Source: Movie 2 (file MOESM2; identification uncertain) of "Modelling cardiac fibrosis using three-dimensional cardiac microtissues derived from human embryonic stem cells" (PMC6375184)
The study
The authors make 3D cardiac microtissues from H9 human embryonic stem cell-derived cardiomyocytes, alone or mixed with mesenchymal stem cells from the same line, and test them as a model of cardiac fibrosis.

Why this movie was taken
It is probably part of the basic description of spheroids made of cardiomyocytes alone, on day 14. About 50,000 single cells were seeded per round-bottom, ultra-low attachment well and left to aggregate. Greyscale transmitted-light microscopy, single panel, no fluorescent marker; no treatment if this is Movie 2. No clock or scale bar is visible in the first and last frames; frame interval and scale are not stated.

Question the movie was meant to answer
Does the spheroid show contractile movement, and if so, with what timing and where?

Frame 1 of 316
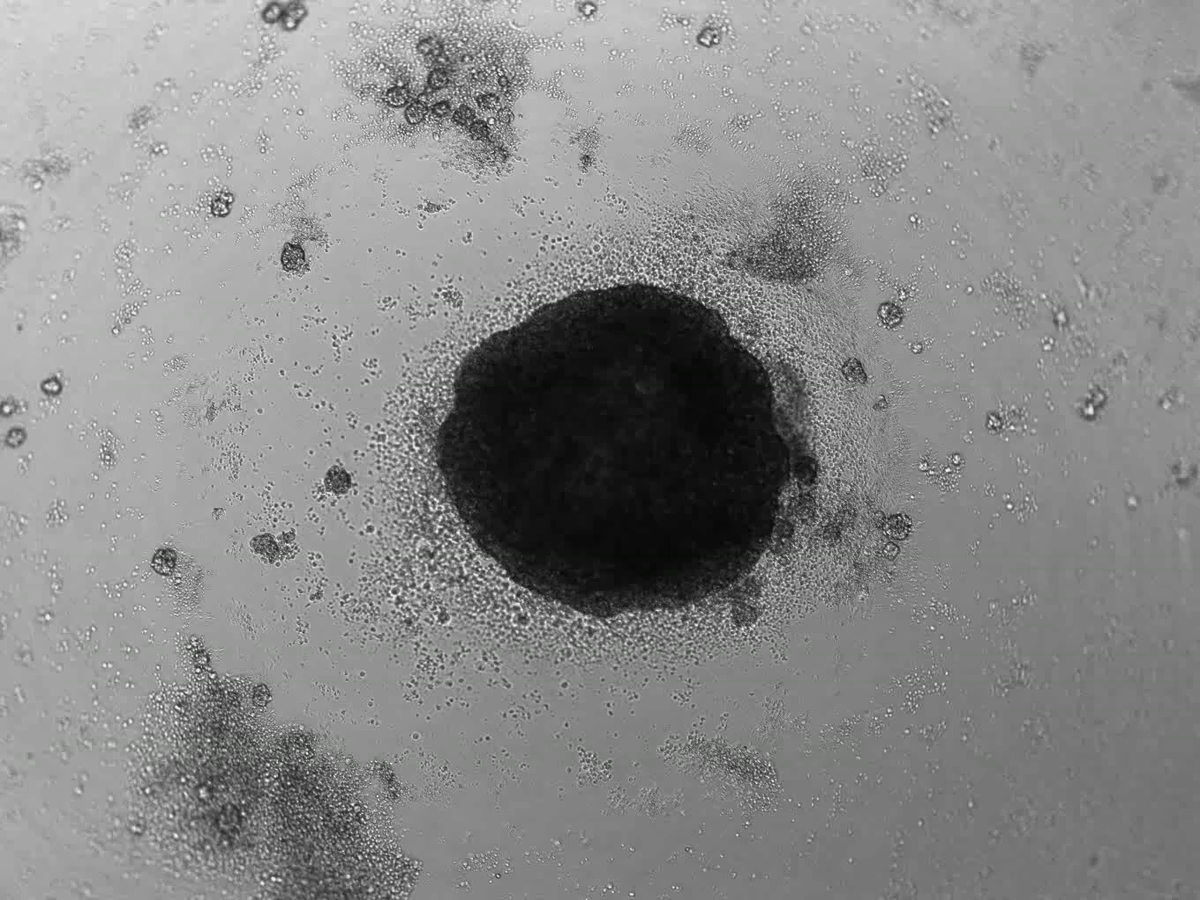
The cells have compacted into a single cardiac microtissue, opaque because many cell layers absorb and scatter the transmitted light. Its lobed but sharply bounded rim suggests smaller aggregates that fused without rounding up completely. Cardiomyocytes given nothing to adhere to typically hold each other through N-cadherin, and cortical actomyosin tension pulls them into a ball.

Around it lies a halo of small, rounded particles, probably dead cells and debris that were shed or never incorporated. A few small clusters also stayed outside, some of them against one flank of the tissue.

From other work, stem cell-derived cardiomyocytes are immature enough to fire spontaneously. Each action potential lets calcium in through L-type channels, ryanodine receptors release more from internal stores, and the sarcomeres shorten until calcium is pumped away. Gap junctions pass the depolarisation between neighbours, so a well-coupled spheroid should beat as one, whereas poor coupling or non-contracting regions would give local or mistimed twitches.

The movie tests which of these occurs. With the interior opaque, the rim will be the best readout, and the loose particles could show whether motion is passed to the surroundings. This single frame cannot say whether the tissue is relaxed, contracted or quiescent, nor whether mesenchymal cells are present.

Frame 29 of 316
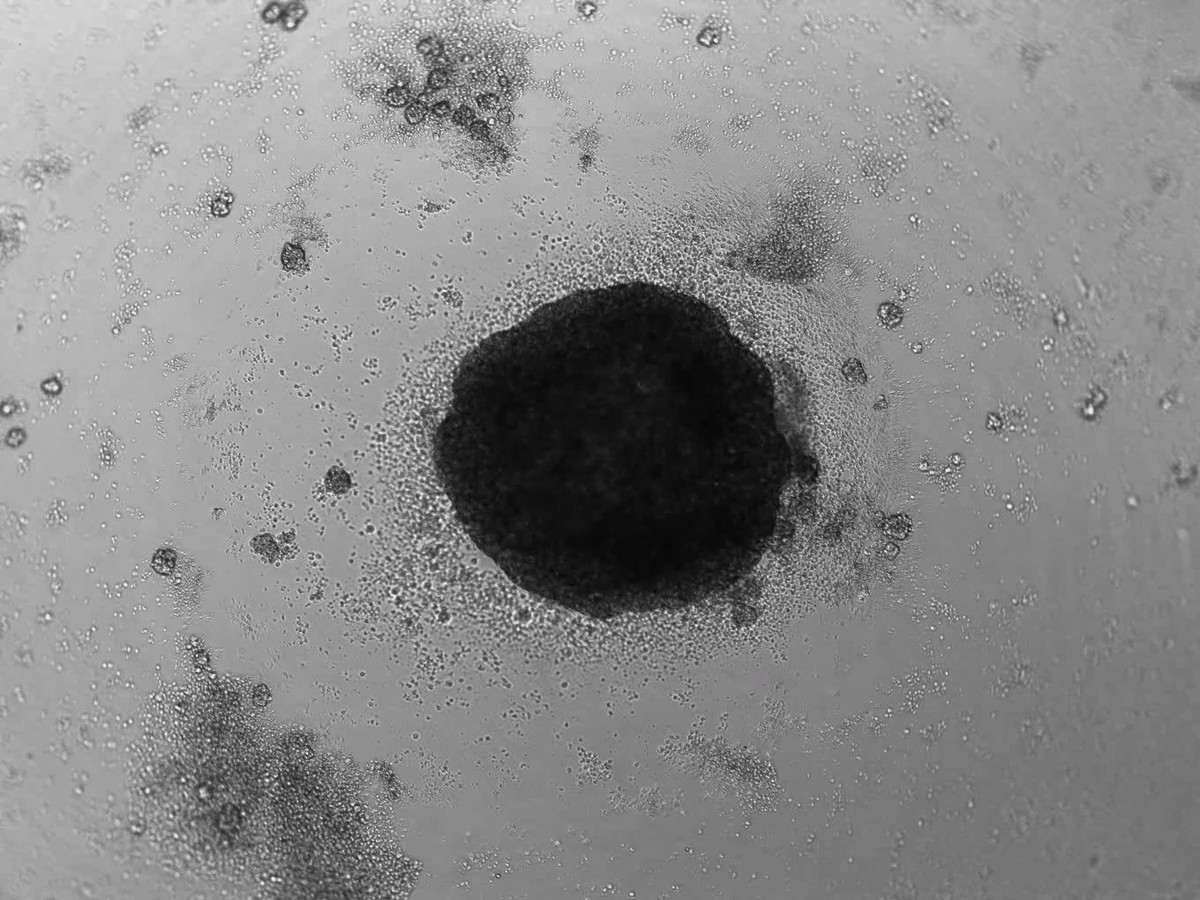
The microtissue has begun a contraction, which shows that at least some of its cardiomyocytes are functional. Its outline stays at rest through frame 27, then changes within two frames: the rim moves outward around most of its circumference, most at the lobe beside the densest loose cells and at the edge opposite that halo. Meanwhile the loose cells beside the halo-side flank are drawn toward the tissue, and some disappear under its rim, leaving a small clear patch. Distant clusters stay still, so this is not a stage shift.

Muscle does not enlarge when it shortens. A nearly incompressible tissue that looks wider from below or above has probably shortened along the line of sight, so displaced volume bulges sideways; tilting could contribute. The inward pull on the loose cells fits a hidden underside that drags them, or medium drawn in beneath it.

A long rest followed by so quick a change suggests a triggered twitch, probably a spontaneous action potential and calcium release, rather than slow remodelling. Whether it relaxes cannot yet be judged.

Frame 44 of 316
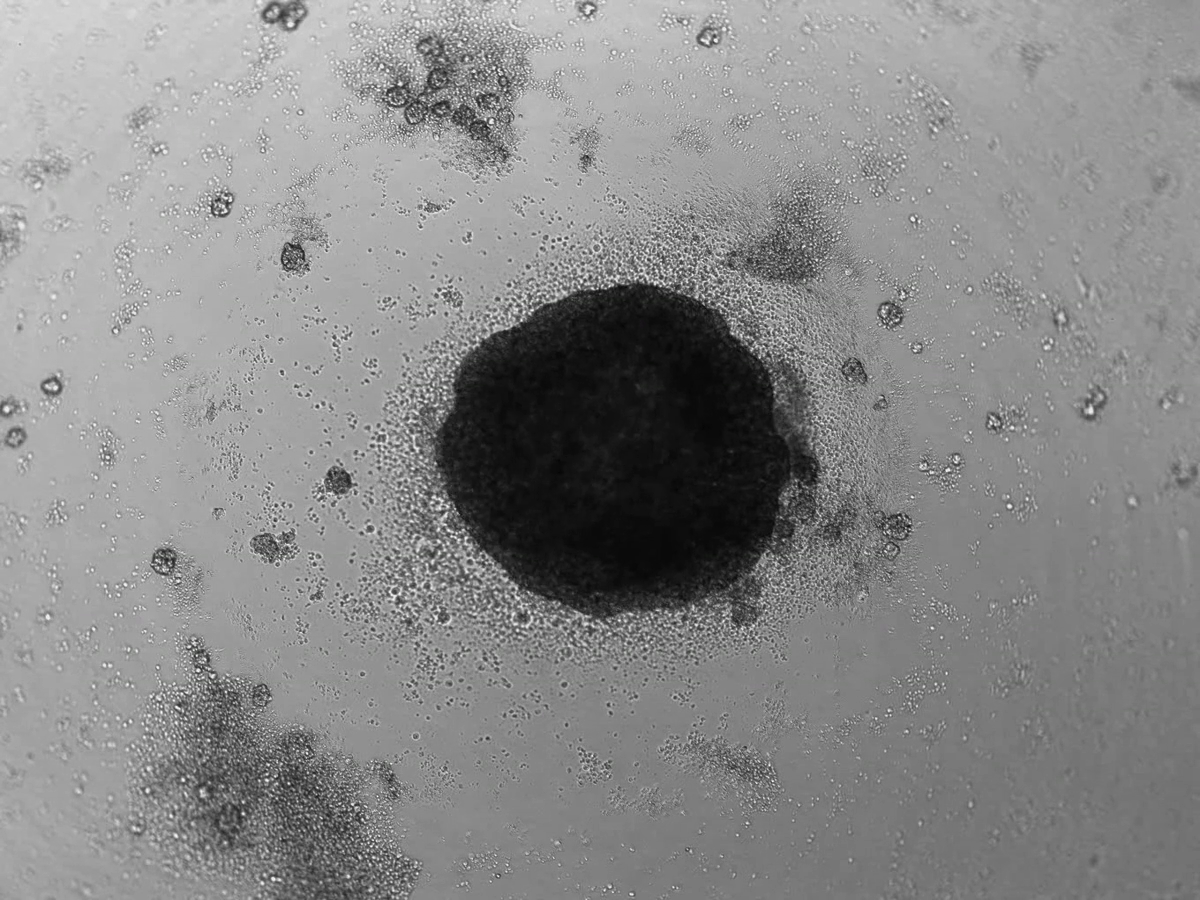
The microtissue has nearly relaxed, completing its first visible twitch. The cardiomyocytes take the tissue to near-maximal widening by about frame 31 and hold most of it for roughly eight frames. The rim then draws back in, half recovered by about frame 41 and mostly recovered by frame 44. The loose cells beside the halo-side flank slide back out from under the rim more slowly, and are still well short of their resting places.

The reversal is expected when active tension falls and stretched contacts and matrix recoil. Widening and narrowing occur together around most of the rim, which fits a shared activation better than a wave caught midway. The trailing loose cells are probably returning passively, against the drag of the medium.

Underneath, the action-potential plateau probably kept calcium high until SERCA and sodium-calcium exchange removed it and myosin detached. Immature cardiomyocytes often clear calcium slowly, but the hold cannot be converted to seconds. One cycle cannot yet establish a rhythm.

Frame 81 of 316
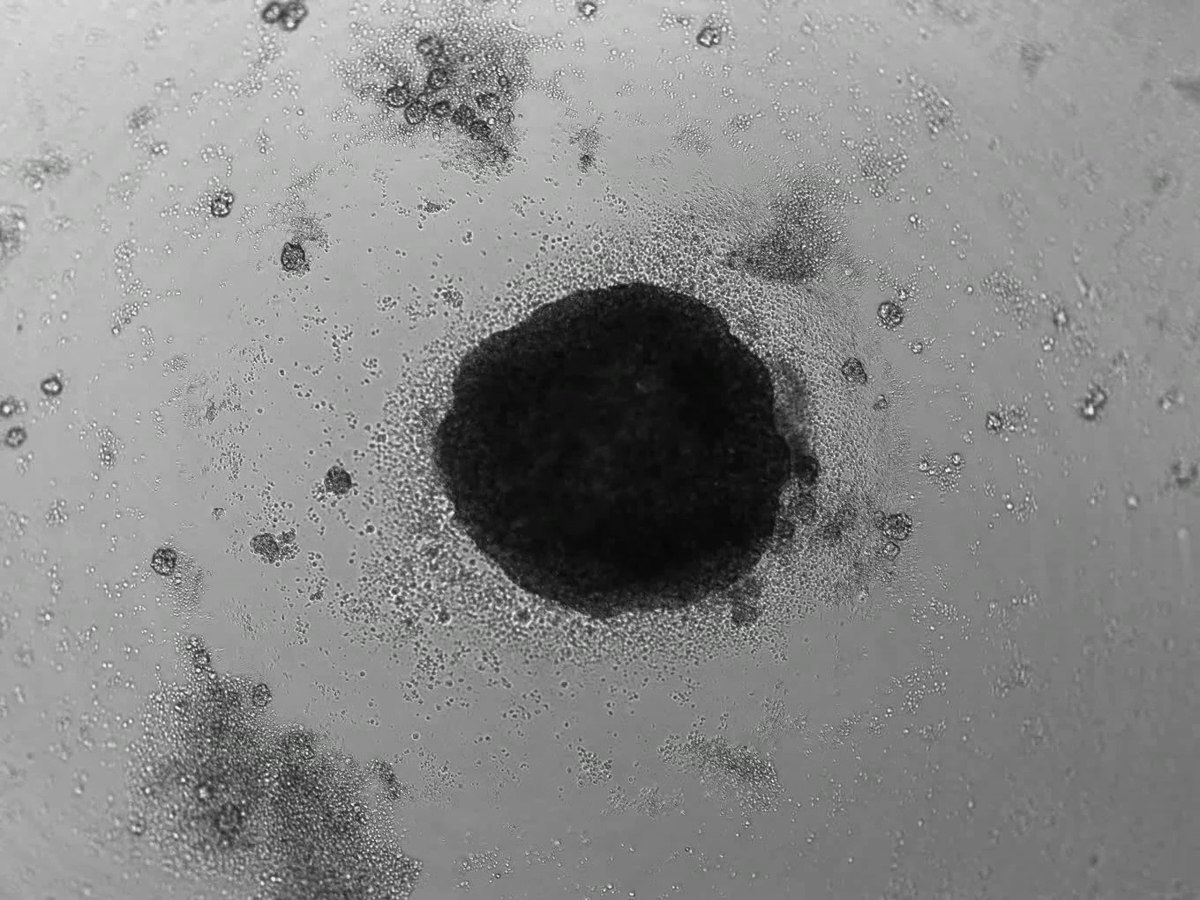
The microtissue has started a second contraction, so its cardiomyocytes beat repeatedly. Its rim rests from about frame 48 to frame 79, while the loose cells complete their slow return. By frame 81 the rim has again spread outward to a little over half its full excursion, and the loose cells beside the halo-side flank are being drawn in, reopening the clear patch. The outlying clusters stay put.

The same deformation in both beats supports a fixed arrangement of contractile and passive tissue, or a repeatable activation route, over randomly mistimed local twitches. A shared trigger through gap junctions is likely, but the opaque interior hides how far activation spreads.

The two onsets are 52 frames apart. During the rest the cells probably reloaded calcium stores while pacemaker-like cells drifted back toward threshold. A model of early-stage human embryonic stem cell-derived cardiomyocytes attributes spontaneous firing largely to L-type calcium and funny (HCN) currents, with little stabilising IK1 (PMC3477113). One interval cannot yet show regularity.

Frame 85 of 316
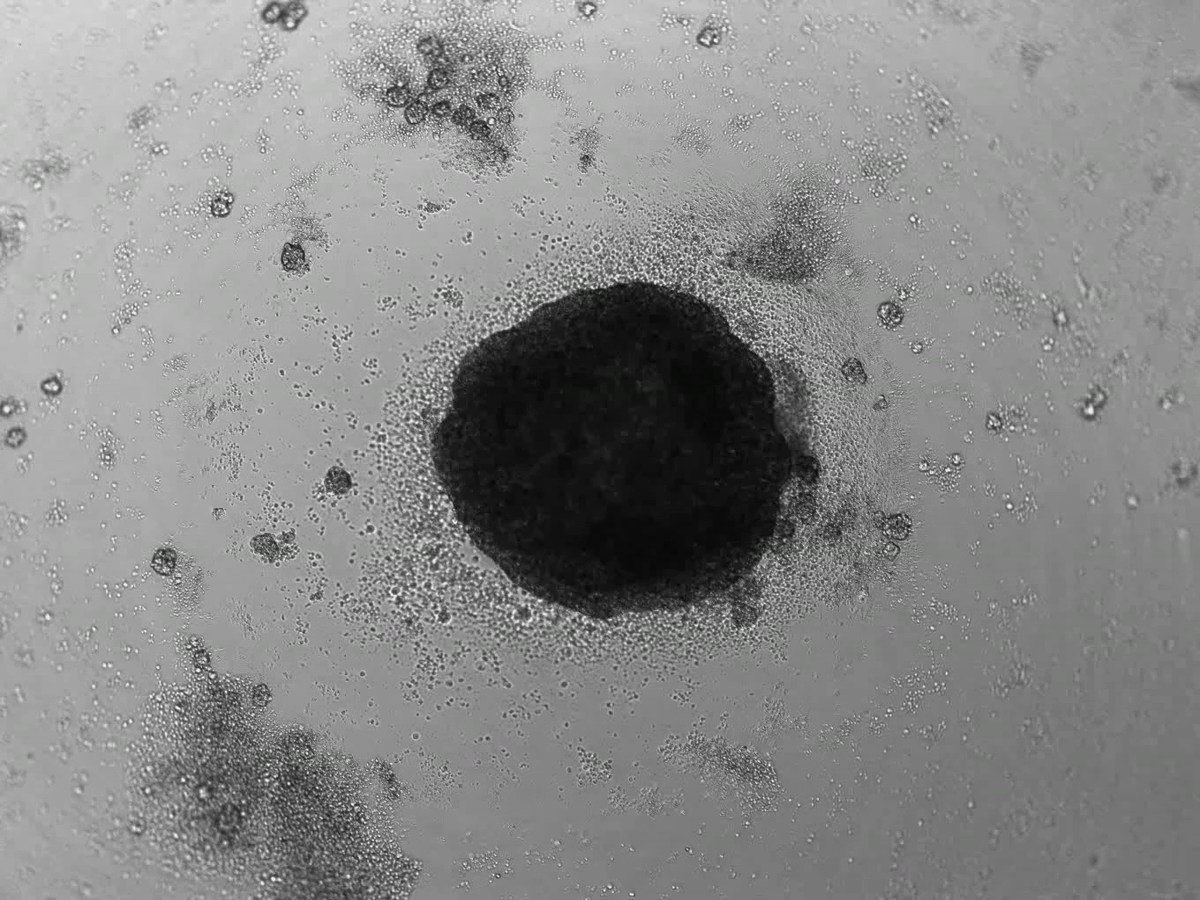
The microtissue completes its shortening and reaches the peak of its second beat, so frame 81 caught the upstroke rather than the full contraction. The rim spreads further outward, with about nine-tenths of the widening done by frame 83 and the rest by frame 85. The tissue then covers about 1.6% more area than at rest.

Calcium released in the cardiomyocytes is probably still recruiting myosin cross-bridges until force balances the stretch of passive cells, contacts and matrix. Most of the rim moves in concert, which argues for a repeatable, coupled contraction, although the rim cannot reveal a fast activation wave inside.

The loose cells beside the halo-side flank do not stay behind: they are carried inward, most strongly next to the rim and hardly at all half a tissue radius away, and the clear patch widens where cells have slipped beneath the overhang. That gradient fits traction or fluid flow directed under the tissue. The small clusters on the other flank are pushed slightly outward with the rim, so displacement does reach that side.

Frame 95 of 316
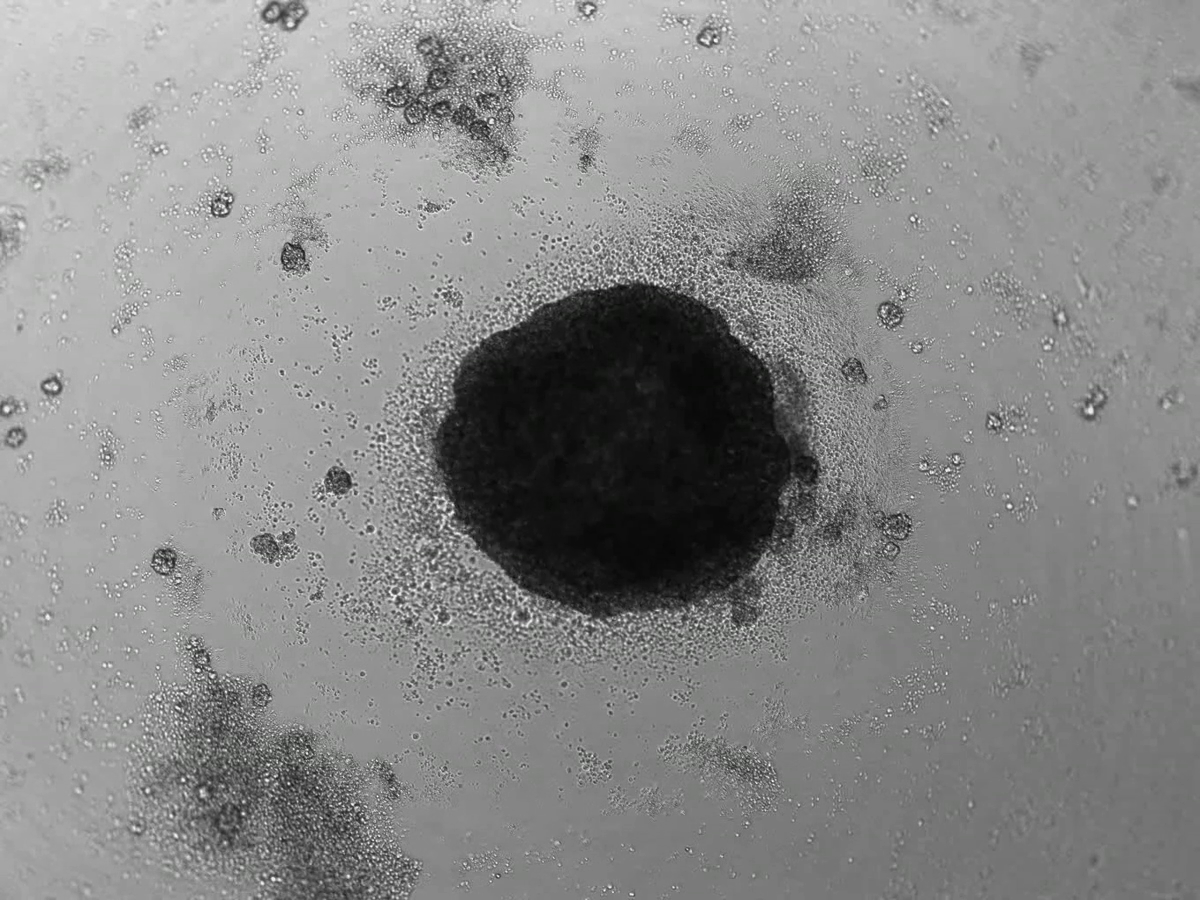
The microtissue is well into relaxation from its second contraction, so its cardiomyocytes are letting go of tension again after a short hold. The widened outline is kept until about frame 90; by frame 93 about a third of the widening has gone, and by frame 95 about two-thirds. The rim draws in, while the loose cells lag behind it, only starting to slide back out and narrow the clear patch.

As in the first beat, the rim regions reverse together, which supports coordinated loss of force, probably as cytosolic calcium falls and cross-bridges detach. Stretched contacts and matrix would then return the tissue toward its resting shape.

The two relaxations are half complete about 52 frames apart, matching the onset spacing, and each contraction stays above half its peak for about 12 frames. The cells therefore repeat both the trigger and the duration, hinting at a stable action potential and calcium transient, although two beats still give only one interval.

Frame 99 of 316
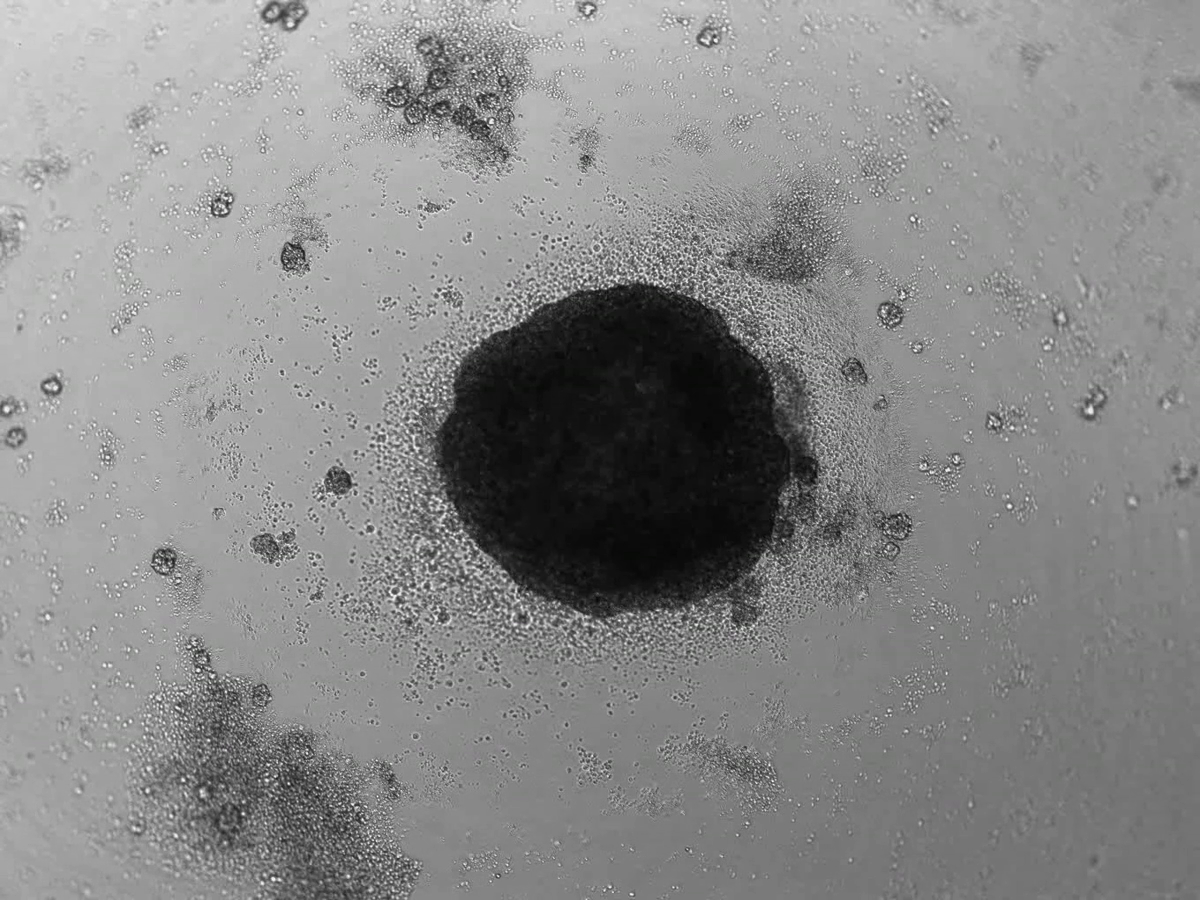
The microtissue has almost finished relaxing from its second beat, so its cardiomyocytes have given up nearly all their active tension. The rim keeps edging inward and by frame 99 retains less than a tenth of its widening. The loose cells beside the halo-side flank emerge from beneath the overhang and refill the clear patch, but about a quarter of their displacement remains.

Cytosolic calcium has probably fallen as SERCA refills the stores and sodium-calcium exchange exports the rest, letting troponin switch the thin filaments off. Stretched contacts, matrix and titin would then restore the sarcomeres.

The tissue recovers faster than its surroundings, so the lag probably belongs to the loose cells and medium rather than to slow muscle. Most of the rim's recoil takes about six to eight frames from frame 90, somewhat longer than the upstroke of about four or five, as expected when force decay waits for calcium removal and cross-bridge detachment.

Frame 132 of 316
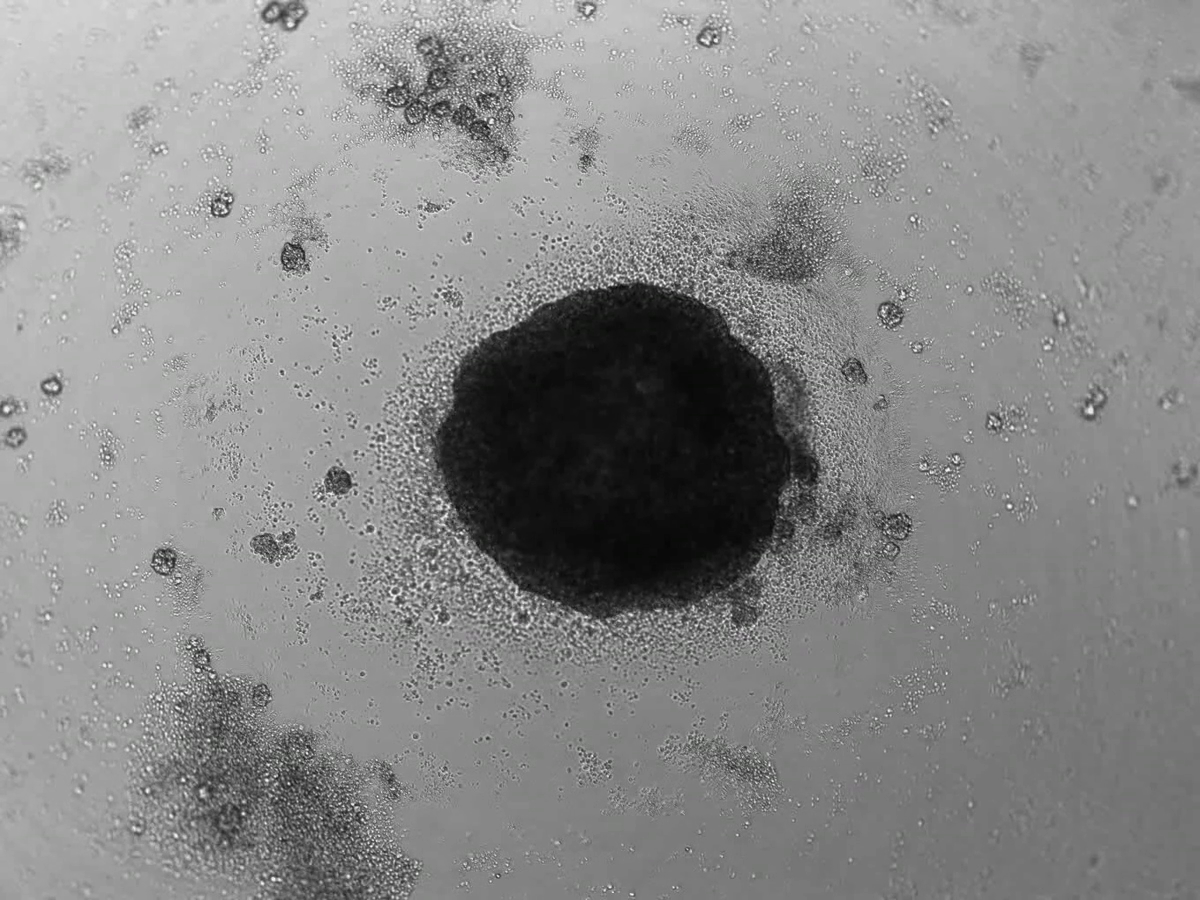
The microtissue has begun a third contraction after another full diastole, so its cardiomyocytes now show a repeating rhythm. Its rim settled by about frame 102 and stayed essentially unchanged through frame 131, while the loose cells crept the last part of the way back. At frame 132 the rim has abruptly spread outward to nearly half its usual excursion, and the loose cells beside the halo-side flank start moving in under it.

The second and third onsets are again 52 frames apart, the same as the first interval. Two matching intervals favour a steady pacemaker over irregular triggering. Probably one dominant group of spontaneously depolarising cells reaches threshold first and recruits its neighbours through gap junctions. The same regions moving in all three beats fits that, and a stable arrangement of muscle, but the origin of activation remains hidden.

